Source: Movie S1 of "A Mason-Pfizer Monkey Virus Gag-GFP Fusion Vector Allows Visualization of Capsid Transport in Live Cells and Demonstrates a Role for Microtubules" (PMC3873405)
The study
The authors build a Mason-Pfizer monkey virus (M-PMV) vector in which eGFP is fused to the carboxyl terminus of the viral Gag polyprotein, the protein that assembles into immature capsids. They use it to study Gag and capsids inside living cells; earlier work relied mainly on fixed cells and bulk biochemistry.

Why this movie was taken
It is the basic live recording of the tagged protein, used for automated particle tracking. The cells are CMMT, a rhesus macaque mammary tumour line that constantly makes untagged wild-type M-PMV, so tagged and untagged Gag are present together. They were transfected with pSARM-GagGFP-M100A and imaged 24 hours later at 37 °C on a Deltavision microscope (60X). Green is Gag-GFP; no other structure is labelled. Single panel, with no printed clock or scale bar. Each frame is a projection of 10 z-sections spaced 200 nm apart, one every 5 s for 2 min (25 frames).

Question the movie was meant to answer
How is the Gag-GFP signal distributed in a living cell, and what, if anything, does it do over two minutes?

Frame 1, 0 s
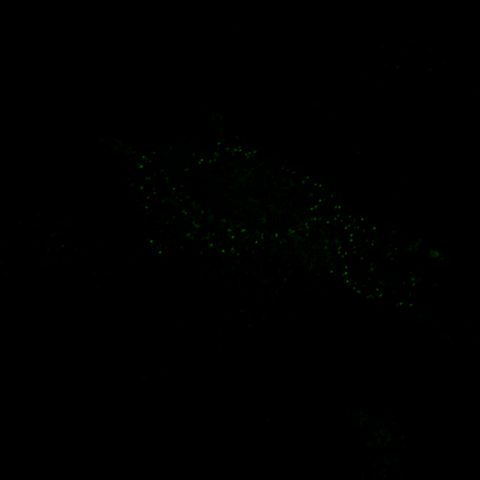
M-PMV builds its immature capsids inside the cytoplasm before they meet the membrane, unlike HIV, whose Gag assembles at the plasma membrane. From earlier work, a signal in the matrix domain of Gag engages dynein and brings translating Gag to the pericentriolar region. Capsids assemble there and travel outward to bud, aided by Env-bearing vesicles, first linked to recycling endosomes and later found mostly positive for Rab7a and Rab9a [PMC6212865]. The vector makes tagged Gag without protease or polymerase and little Env [PMC6212865], so the resident virus supplies these, and its untagged Gag probably helps the bulky tag fit into the shell.

At this moment one elongated cell is expressing strongly, with dimmer cells around it, and much of its visible Gag is already in well over a hundred small, separate puncta. They suit capsids or clusters of them, though light microscopy cannot prove that each is one complete capsid. Puncta line parts of the cell margin, crowd the narrower end, and flank a region with faint haze and few spots, probably the nucleus. Another Gag pool lies at the nuclear pole facing the narrower end: a diffuse fan, about seven times brighter than the haze elsewhere in the two ends, with few puncta. Its place suits the pericentriolar region, where unassembled Gag or out-of-focus capsids could collect, but no centrosome is labelled. The projection spans only about 2 µm, so marginal puncta could be docked, budding or merely nearby.

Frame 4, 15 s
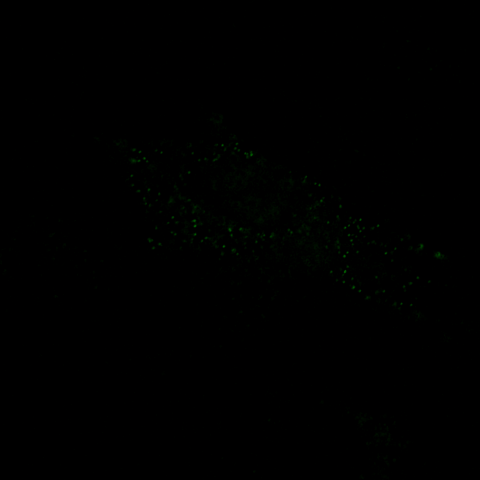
Gag-GFP particles are mobile on a scale of seconds, but far from equally. In the broad end, only about a third of puncta have a punctum at nearly the same spot 5 s later, so most cannot be matched with confidence. Beneath the probable nucleus, along the upper margin and in the narrower end, half to two-thirds do, far more than chance overlap would give, and a pair on the narrower end's lower edge and another on the upper margin stay almost in place for the full 15 s. This contrast argues against drift of the whole cell and suggests freely moving cytoplasmic particles alongside others held back, perhaps at the membrane or on cytoskeleton or endosomes.

The overall pattern holds, with no visible net flow outward and the central region still poor in puncta. Random motion in crowded cytoplasm, short motor-driven runs, or both could move the mobile particles; 5 s sampling cannot separate them. Puncta that appear or vanish have probably crossed the thin imaged slab, so they are not evidence of assembly or release.

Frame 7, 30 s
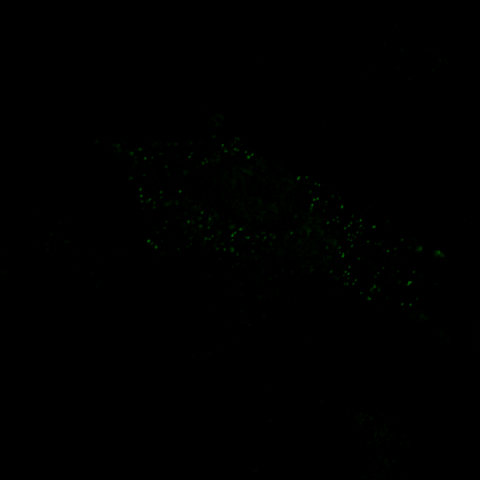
Gag-GFP particles continue to show two kinds of behaviour, and being held back is not confined to the margins. In the broad end, the short row of puncta present at 15 s has broken up by 20 s, and its members cannot be traced. Close to the lower side of the probable nucleus, by contrast, about two-thirds of puncta keep their places from one frame to the next. The pair on the upper margin near the narrower end and the pair on its lower edge also persist, while small groups at the broad end's lower corner and on the upper margin jostle without leaving.

Jostling in place suggests tethering or caging, probably by cytoskeleton, endosomal membrane or, at the edges, plasma membrane; with only Gag labelled, these cannot be told apart. The mobile particles may be diffusing or making brief motor-driven runs. Overall distribution is unchanged, with no net outward movement and no discernible release, so these 15 s show local exchange, not a wave of export.

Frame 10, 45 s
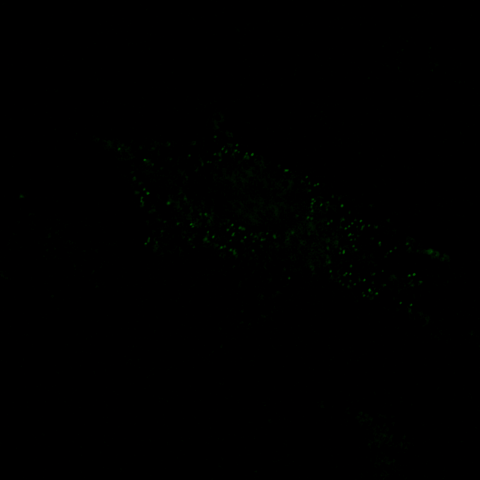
Gag-GFP particles are still exchanging locally, but one now shows what looks like directed travel. A bright, isolated punctum on the upper margin beside the probable nucleus moves along the cell edge toward the broad end at every 5 s step, fastest between 35 and 40 s, then slows. Steady progress along one path hints at motor-driven transport or sliding along the cortex, although four positions cannot exclude a lucky diffusive run. It runs along the edge, not outward, so it is not evidence of export.

Two large Gag bodies at the narrower end's upper tip, separate at 30 s, come together: the inner one moves outward from 30 s and by 45 s touches the outer one. The lower-edge pair stays held. A short file at the nuclear pole, slanted at 30 s, stands as a straight line of puncta by 35 s and keeps re-forming there, perhaps lined up on a filament or against the nuclear envelope. A bright clump in the narrower end has dispersed into spots that cannot be traced.

A bright spot lies below the cell's main body at 40 and 45 s, where faint Gag specks suggest a thin, dim part of this cell or a neighbour. Another appears far beyond the broad end at 45 s only. Neither was seen leaving the cell, so they do not demonstrate release.

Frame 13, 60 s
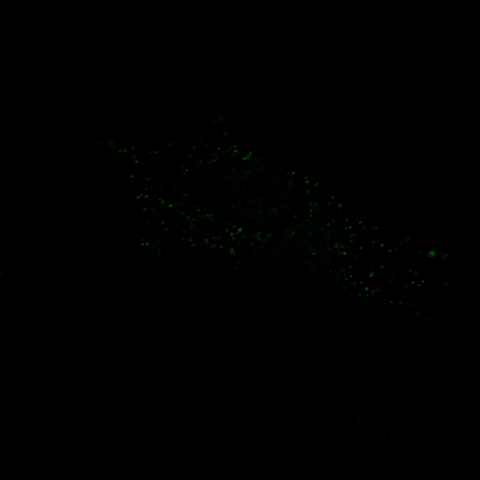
A Gag-GFP particle now appears to make the clearest long run so far, and it goes inward. The bright spot below the main body stays put until 45 s, is dim and drawn out at 50 s, and a bright spot on the same straight line lies beside the diffuse Gag at the nuclear pole by 55 s and slightly farther in at 60 s. Over 15 s that is more than a quarter of the nucleus's length, most of it in one step. In a region with hardly any other bright puncta these are probably one particle; a fast, straight, inward run suits motor transport, perhaps by dynein, though no microtubule is labelled.

Other particles switch between being held and moving. The punctum that ran along the upper margin stays almost still from 45 to 55 s, then steps back toward the narrower end, which would suit opposing motors or confined diffusion near the cortex. The lower-edge pair, steady until 50 s, has lost the brightness of one member by 60 s. Beneath the nucleus, several puncta hold their neighbourhood, and a brighter spot there at 55 s probably reflects particles lying close together rather than capsid growth.

At the narrower end's upper tip, the two bodies that had come together appear as one compact, rounded body by 60 s, possibly clustered particles or loaded compartments in contact. The stray spot beyond the broad end was brief and remains unexplained. Release is not visible.

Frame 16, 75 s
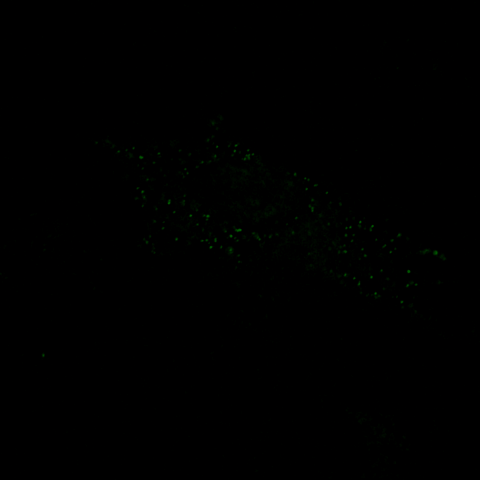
The compact Gag-GFP body at the narrower end's upper tip comes apart again. The rounded body seen at 60 s draws out along the axis of the tip, shows two lobes by 70 s, and by 75 s is a compact outer spot with a fainter, elongated patch behind it. Because two bodies were separate there at 30 s and came together by 45 s, this is most simply the same two parting after contact, though fusion and division of a Gag-loaded compartment cannot be excluded. Neither piece is seen to leave the cell.

Particles near the upper edge are comparatively restrained. The punctum that reversed earlier now barely shifts, while another farther along creeps toward the nucleus until 70 s, then stops. The short file bordering the nucleus keeps its alignment, which supports a shared scaffold, though which one is unknown. Restraint also extends deeper into the narrower end: in its upper half about three-quarters of puncta keep their places at each step, whereas most along its lower side reshuffle, so the two behaviours coexist within one region. The probable inward-running particle slips back a little at 65 s and then lingers beside the diffuse Gag at the nuclear pole.

A lone spot far from the cell appears only at 75 s, so its origin is unknown and it is no evidence of budding.

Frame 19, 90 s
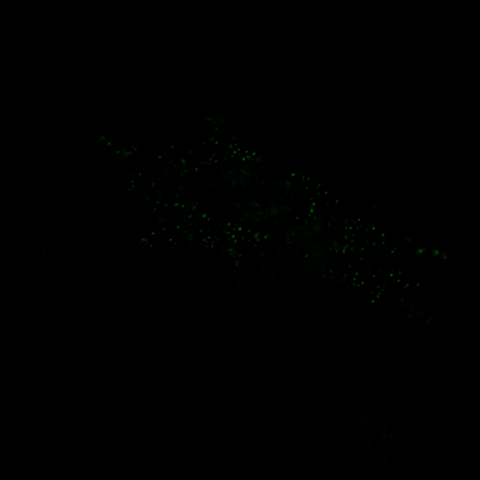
Gag-GFP particles beneath the probable nucleus lie side by side and then separate. An elongated bright spot there, which holds its place from 75 to 80 s, shows two lobes at 85 s and by 90 s is a single rounded punctum with others spaced around it. The total signal at that place falls by about a third in the same step, so one member has moved off or left the imaged slab rather than merging with the other. This supports my earlier reading of close neighbours over capsid growth. Their persistence together for at least 10 s suggests a shared anchor or cage.

At the narrower end's upper tip, the fainter inner patch tightens and brightens by 85 s while the outer spot broadens and dims. The two stay in place, so this probably reflects particles shifting within each body or in depth; transfer between them is not shown.

The upper-margin punctum and the file bordering the nucleus remain restrained, while the broad end reshuffles at every step. The distant spot is gone by 80 s, and no particle visibly leaves the cell.

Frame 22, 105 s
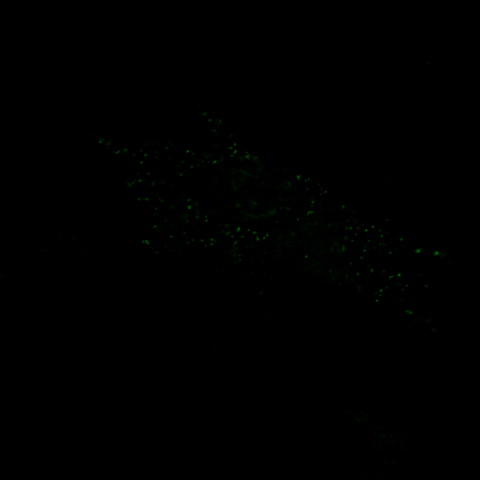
Gag-GFP particles beneath the probable nucleus show how local the restraint is. One bright punctum and an isolated dimmer one nearer the narrower end barely shift over all 15 s, while close neighbours of the bright one rearrange at every step. Neighbours in the same cytoplasm behaving so differently favours individual tethering over a uniformly stiff region, though the anchor is unlabelled. Beside the bright punctum, a loose Gag patch resolves by 95 s into several separate puncta, again suggesting crowding, not fusion.

The file bordering the nucleus stretches into a line by 100 s, then its lower end swings aside, so any scaffold holding it is probably flexible. The upper-margin punctum dims by 100 s with a fainter neighbour beside it, and at 105 s one larger, brighter spot lies there, so the two have probably come to overlap, though a change of depth could contribute.

At the narrower end's upper tip, both bodies tighten without leaving. Beyond them a small, dim Gag spot creeps outward along the tip at each step from 90 s, a rare sign of outward movement, slow enough for transport, for diffusion in a thin process or for extension of the process itself. A Gag spot sharpening at the lower tip at 105 s was preceded by faint signal there, so it need not be new assembly. No release is visible.

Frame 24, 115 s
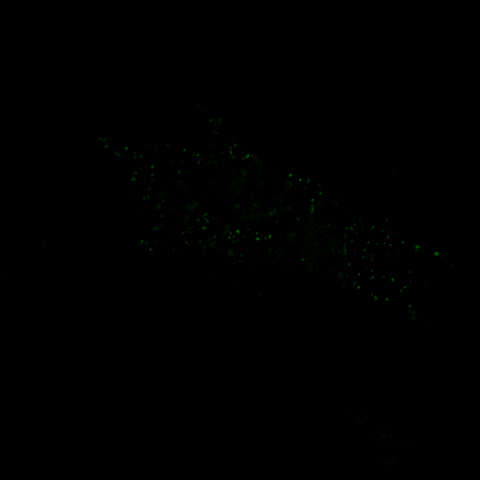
Gag-GFP particles in the narrower end remain sharply divided by behaviour. In its upper half, several puncta keep their positions relative to each other through all three time points, whereas those along its lower side mostly rearrange. Tethering or caging therefore probably holds many cytoplasmic particles here for at least 10 s.

The file bordering the nucleus swings back into a straight line by 110 s and stays there, which strengthens the case for a flexible scaffold. The enlarged upper-margin spot of 105 s is replaced at 110 s by a bright punctum farther toward the broad end and dimmer ones close to where it had been. Either one of two overlapping particles jumped along the edge or another came into the slab, so this step does not establish a run, and nothing in it points outward.

At the lower tip the Gag spot elongates and, by 115 s, appears as a short row of smaller spots, suggesting clustered particles. The two upper-tip bodies persist in place, and the dim spot beyond them is still a little farther out. Below the cell, a spot brightens at 110 s and fades by 115 s at a site that already carried faint signal, so it probably moved in and out of focus. No release is visible.

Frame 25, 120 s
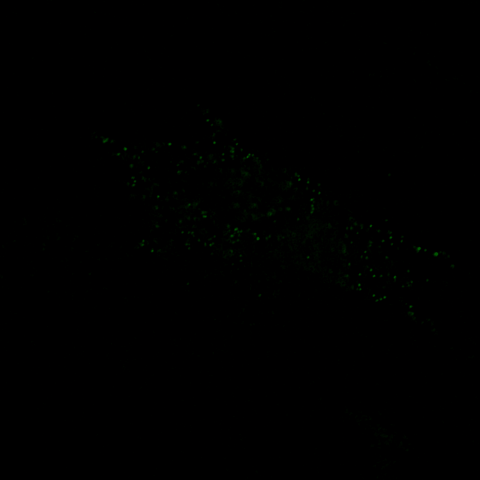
Gag-GFP ends the two minutes much as it began, as many separate particles that are held or exchange places locally while the cell-wide pattern persists. Beneath the probable nucleus, one bright punctum stays put while the group beside it rearranges and a bright neighbour fades, again favouring individual tethering or caging. The file bordering the nucleus keeps its line, whereas about two-thirds of broad-end puncta cannot be matched across this single step. The diffuse Gag at the nuclear pole is dimmer than at 0 s, but so are the nuclear haze and the cell as a whole, so bleaching or focus explains this as well as assembly would.

The isolated upper-margin punctum is no longer at its 115 s position, and a spot now sits closer to its neighbour on the narrower-end side. This could be a shift toward the narrower end, but 5 s sampling leaves its identity uncertain.

Below the cell, a spot sharpens where faint signal already lay at 115 s, so it probably came into focus and was not newly released. The upper-tip bodies persist, with the small spot beyond them still visible and not seen to detach. The movie shows mixed mobility, but neither assembly nor budding.

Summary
M-PMV Gag is known from other work to assemble immature capsids near the centrosome, which then travel outward to bud. In this CMMT cell, Gag-GFP is already in well over a hundred puncta at 0 s, consistent with capsids or small clusters, around a punctum-poor region that is probably the nucleus. A diffuse Gag pool with few puncta lies at the nuclear pole facing the narrower end and may mark the pericentriolar region. Mobility differs by place: over 5 s about a third of broad-end puncta keep their position, against roughly 60% beneath the nucleus, on the upper margin and in the upper half of the narrower end. About twenty sites hold a punctum in at least 20 of 25 frames. One upper-margin punctum runs along the edge from 30 to 45 s, pauses, and steps back by 60 s. Another, below the main body, probably runs straight inward to the nuclear pole between 45 and 60 s and lingers there. Two large bodies at the narrower end's upper tip come together by 45 s and part by 75 s. A file bordering the nucleus bends near 105 s and straightens by 110 s. At 120 s the overall distribution is much as it began, with no assembly, net export or release seen.

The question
The movie answers the question partly. Gag-GFP is distributed as many discrete puncta throughout the cytoplasm and along the margins, plus a diffuse pool at one nuclear pole and faint haze over the nucleus. Successive frames show mobile and restrained particles side by side, with restraint commoner than the reshuffling broad end suggests. The movie does not show by eye how they move. Five-second sampling breaks identities, and projection hides depth, so diffusion, motor transport and tethering remain candidates; tracking could add statistics but would face the same ambiguity. A companion movie from the same study, with mCherry-tubulin, shows Gag-GFP particles among microtubules at shorter intervals, where most can be followed. Whether each punctum is one complete capsid is also unresolved.

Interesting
The inward run at 45 to 60 s opposes the expected export and ends at the diffuse Gag pool. It could be dynein carrying a particle back toward the centrosome, or unrelated particles that happen to align. Confidence is moderate that it is one particle and low for the motor; faster imaging with tubulin and a centrosome marker would test it.

Gag signal in the thin extension of the broad end roughly doubles between the first and last 20 s while the cell as a whole dims, and a dim spot creeps outward beyond the narrower end's upper tip from 90 to 120 s. Particles may be entering protrusions, or the protrusions may be growing or shifting into focus. Confidence is low; a membrane marker with faster, deeper stacks would test this.

The two upper-tip bodies could be capsid clusters or loaded endosomes. Their meeting and parting is fairly clear, their identity is not; electron microscopy and Rab7a, Rab9a and Rab11 labelling would help, since Env was found mainly with Rab7a and Rab9a [PMC6212865].

The file bordering the nucleus brightens by nearly half over the movie, although individual puncta may change. It could mark a microtubule, intermediate filament or nuclear-envelope site. Confidence is moderate for the alignment and low for the scaffold; tubulin, vimentin and lamin markers, then nocodazole or dynein inhibition, would distinguish them.

